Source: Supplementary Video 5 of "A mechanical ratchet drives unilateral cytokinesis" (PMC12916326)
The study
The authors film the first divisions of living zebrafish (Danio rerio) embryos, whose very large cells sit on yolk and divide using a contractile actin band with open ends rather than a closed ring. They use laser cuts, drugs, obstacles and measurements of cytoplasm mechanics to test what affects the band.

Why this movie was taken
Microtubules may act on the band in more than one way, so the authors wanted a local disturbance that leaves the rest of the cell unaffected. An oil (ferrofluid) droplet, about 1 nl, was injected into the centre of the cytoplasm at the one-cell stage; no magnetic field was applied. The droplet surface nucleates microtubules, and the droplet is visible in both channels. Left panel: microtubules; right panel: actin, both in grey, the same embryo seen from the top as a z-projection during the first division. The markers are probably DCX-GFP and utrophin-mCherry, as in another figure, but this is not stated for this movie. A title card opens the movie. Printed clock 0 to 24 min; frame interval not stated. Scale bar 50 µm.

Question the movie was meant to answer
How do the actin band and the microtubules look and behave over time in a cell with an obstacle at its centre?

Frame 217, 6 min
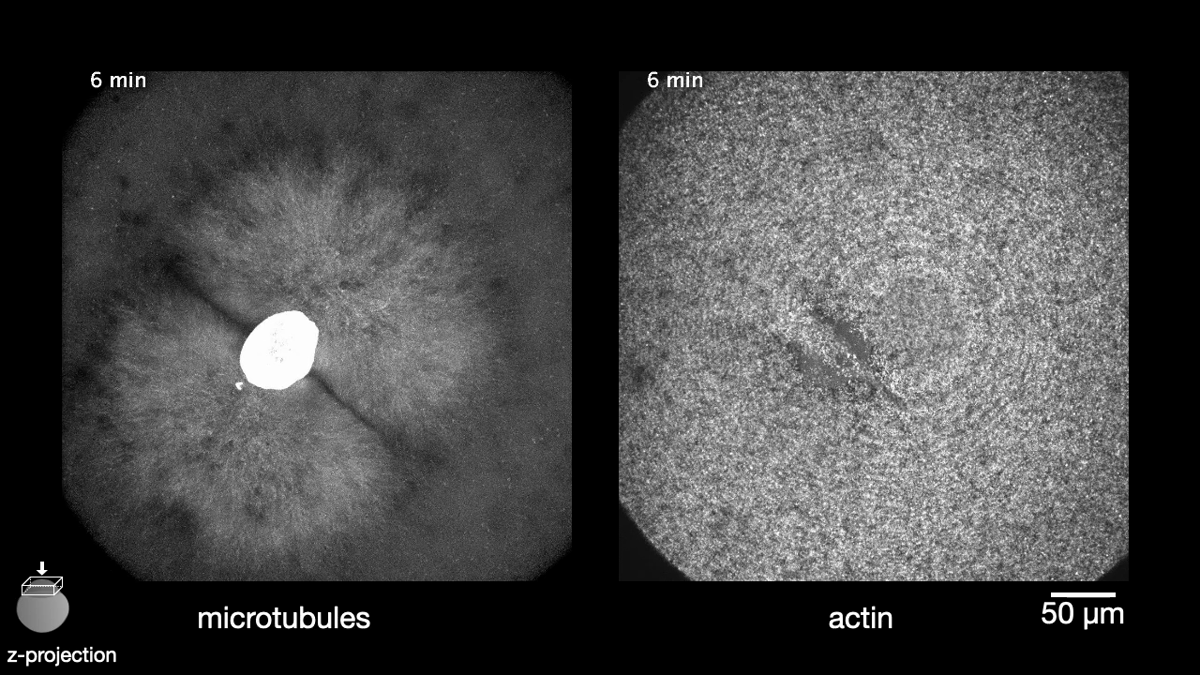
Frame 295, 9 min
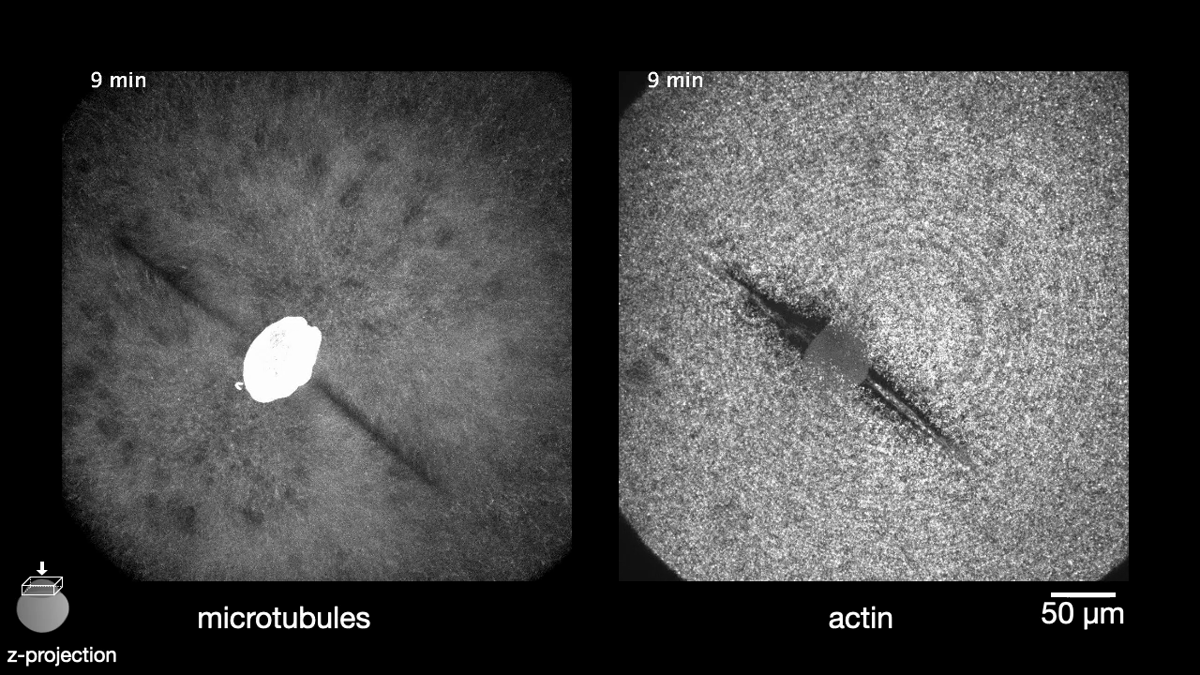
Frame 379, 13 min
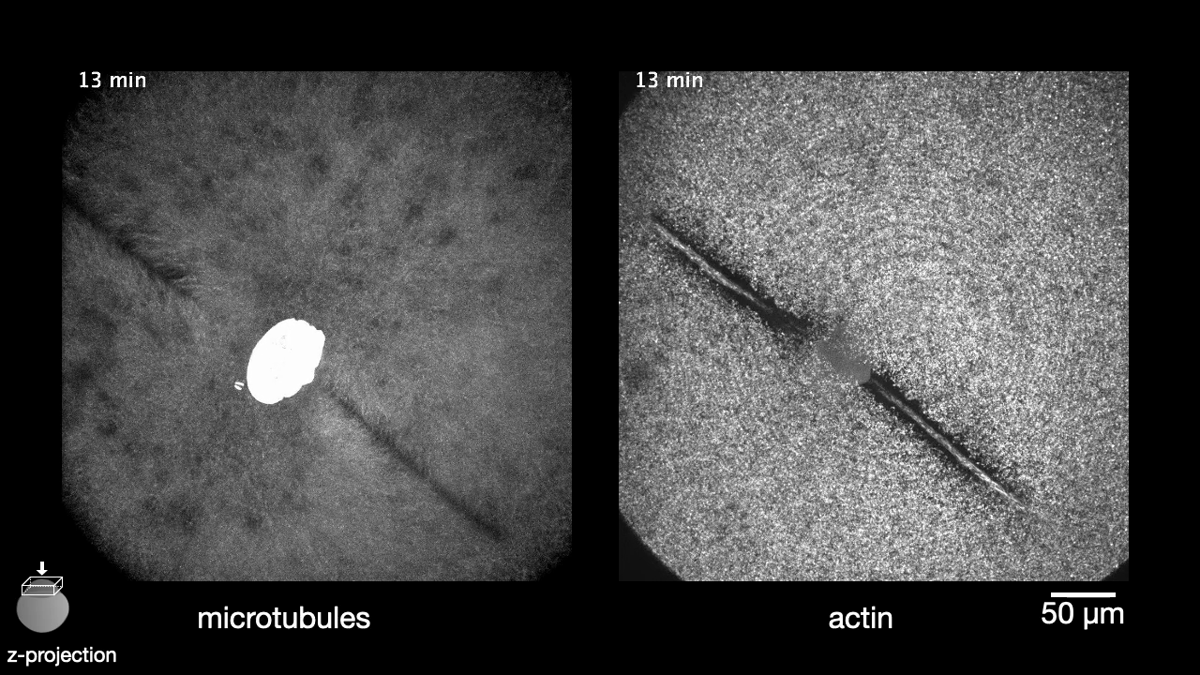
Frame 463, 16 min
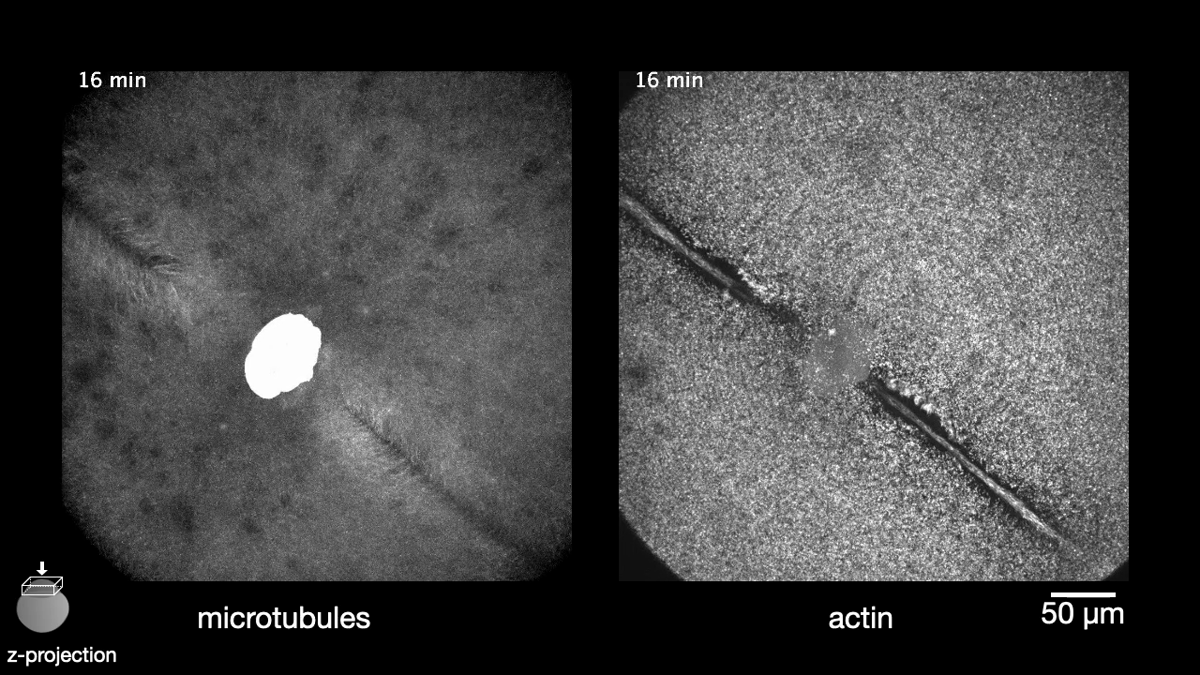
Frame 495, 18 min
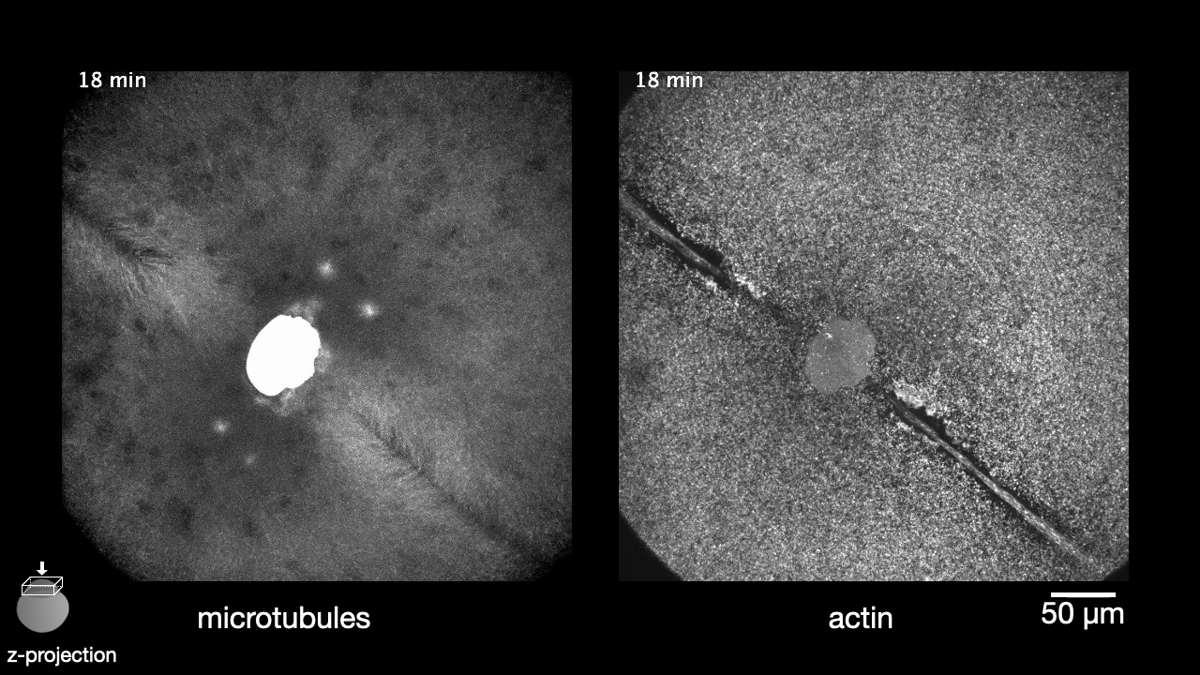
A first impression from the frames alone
One cell shows two withdrawals of the band's open ends: a brief one that arrests, and a later one that does not. Seen: at about 7 min the strip over the oil parts. One arm's inner end draws back nearly 30 µm in about a minute, stops at the oil's edge, and both arms then keep extending. From about 17 min the inner ends leave again at 5 to 14 µm/min and are still moving at 24 min, while the outer end of the longer visible arm stays put. Inference: the same cell behaves like a load-bearing cytoplasm when asters fill it and like a yielding one when they are gone. The first withdrawal is the faster one, so aster-filled cytoplasm may limit how far an end moves more than how fast it starts. The oil's edge, the amount of stored tension or a hidden link under the oil could also have stopped the first withdrawal.

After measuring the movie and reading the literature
Early band gap forms mainly by clearing
In one dividing zebrafish egg with an oil drop in its middle, the late pulling-back of the two actin half-bands is real and already published, while the earlier "pull-back" off the drop looks mostly like actin fading from view in place, with only about 7 µm of true sliding.

What could not be tested comes first: this is one embryo, no oil-free band was tracked at the same stage, and there are no raw z-sections. The cause of the early event is therefore inferred.

The reader saw one cell perform the same experiment twice: a brief withdrawal of the actin band's inner end that stops, then a lasting one. The two look like different kinds of event.

The early one is visible. Actin covers the oil until 6.75 min; the left edge then crosses about 35 µm in under a minute. But an edge can move because material slides or because it vanishes. Texture in the tongue moves at 9-12 µm/min at most and slides about 7-8 µm in all; the right arm slides about 4 µm. One reading of 41 µm/min did not recur on retest. Actin excess drops about fivefold with almost no pile-up. Nor does it stop at the oil: the left arm's innermost stretch is dark by 9-12 min, in full interphase, and a clearing front runs on along both arms, although at a stricter threshold the right arm shows no orderly front. Without oil, the same strip darkens outward in Video 1, and less regularly in Video 4. I put 65% on normal actin clearing crossing a place where no condensed band remains. Actin sinking below the imaged depth is the strongest rival, and a link beneath the oil cannot be excluded.

The late event is genuine motion in both arms. Outward flow starts near 13 min at 3-6 µm/min and reaches 12-16 at 18-20 min, as aster texture goes and compact microtubule foci appear near 17 min. This is the authors' own result: half-bands stable with asters, collapsing without them. The speeds fit their values for M-phase and for drug-induced microtubule loss. The slow flow beforehand resembles their arrested-interphase contraction; that link is inference.

So the reader's main inference is not supported. Measured as material, the first withdrawal is not the faster one, so it cannot show that asters limit distance more than initial speed. The fixed outer end is not testable, because that arm runs to the image corner.

What remains is small: a damped slide of 4-8 µm at two tips of one embryo, ending within a minute while asters are present. Its length resembles the paper's laser recoil (7.8 µm), but it takes about a minute rather than ten seconds. The phrase 'stable half-bands' suits the right arm better than the left, whose visible inner end faded back during interphase; whether it disassembled or sank needs the raw stacks.

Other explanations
(1) Recoil of a parted band, arrested by aster-filled cytoplasm, as the main cause of the first event: about 0.12. For: a real slide, 7-8 µm left and about 4 µm right, decaying with distance and stopping in about a minute. Against: it covers about a quarter of the edge movement; its peak of 9-12 µm/min is not faster than the second withdrawal; laser recoil is 7.8 µm with a time constant near 3 s, though a slow parting need not be that quick.
(2) Depth or projection effect as the main cause: about 0.2, and a likely contributor. Actin may leave the imaged depth as the furrow ingresses. For: the top of the furrow goes dark in Video 1 as it deepens. Against: the oil-panel level falls at 6-8 min (131 to 90), so the actin is not simply outshone, and grains over the oil disappear patch by patch. Raw stacks are needed.
(3) Hidden actin link under the oil until 17 min: cannot be excluded; it would explain why the right end stays.
(4) Drift or display scaling: unlikely. The oil moves only a few µm, far cortex changes 129 to 136 at 7-9 min, and shifts are opposite in the two arms.

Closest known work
Nearest: PMC12916326 (opened, the source): same second withdrawal, same explanation, comparable rates; nothing is left as new there. It does not mention the early parting; what is left is a small unreplicated slide and the fading of one inner end. PMC13640693 (opened; 2026 preprint, Xenopus extract and medaka): F-actin clearing and fluidization at the midplane before furrowing, citing similar clearing in zebrafish; same kind of clearing, but deep, with no obstacle or band ends. PMC12979205 (search opening only, not opened): aster-based partitioning, no band ends. Four searches, so the literature check is limited.

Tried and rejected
Automatic tracking of the bright collars in the second event failed after about 20 min (thresholds picked up background); correlation velocities are used instead. A bright-pixel count for microtubule foci was dominated by oil halo and rose only after 18 min, later than the 17 min seen by eye. Mean microtubule brightness fell smoothly from about 7 min and gives no sharp time for aster loss, so it was not used. Zero velocities before 6 min have low correlation and may reflect fixed pattern; nothing rests on them. The 70% front rule gave an irregular front in Video 4. Video 4 scale bar was not detected, so its distances are approximate. One -41 µm/min reading in the first tracker run did not recur in the second. Videos 6, 11 and 14 were opened and viewed but not measured. Oil-free tracking was not done.

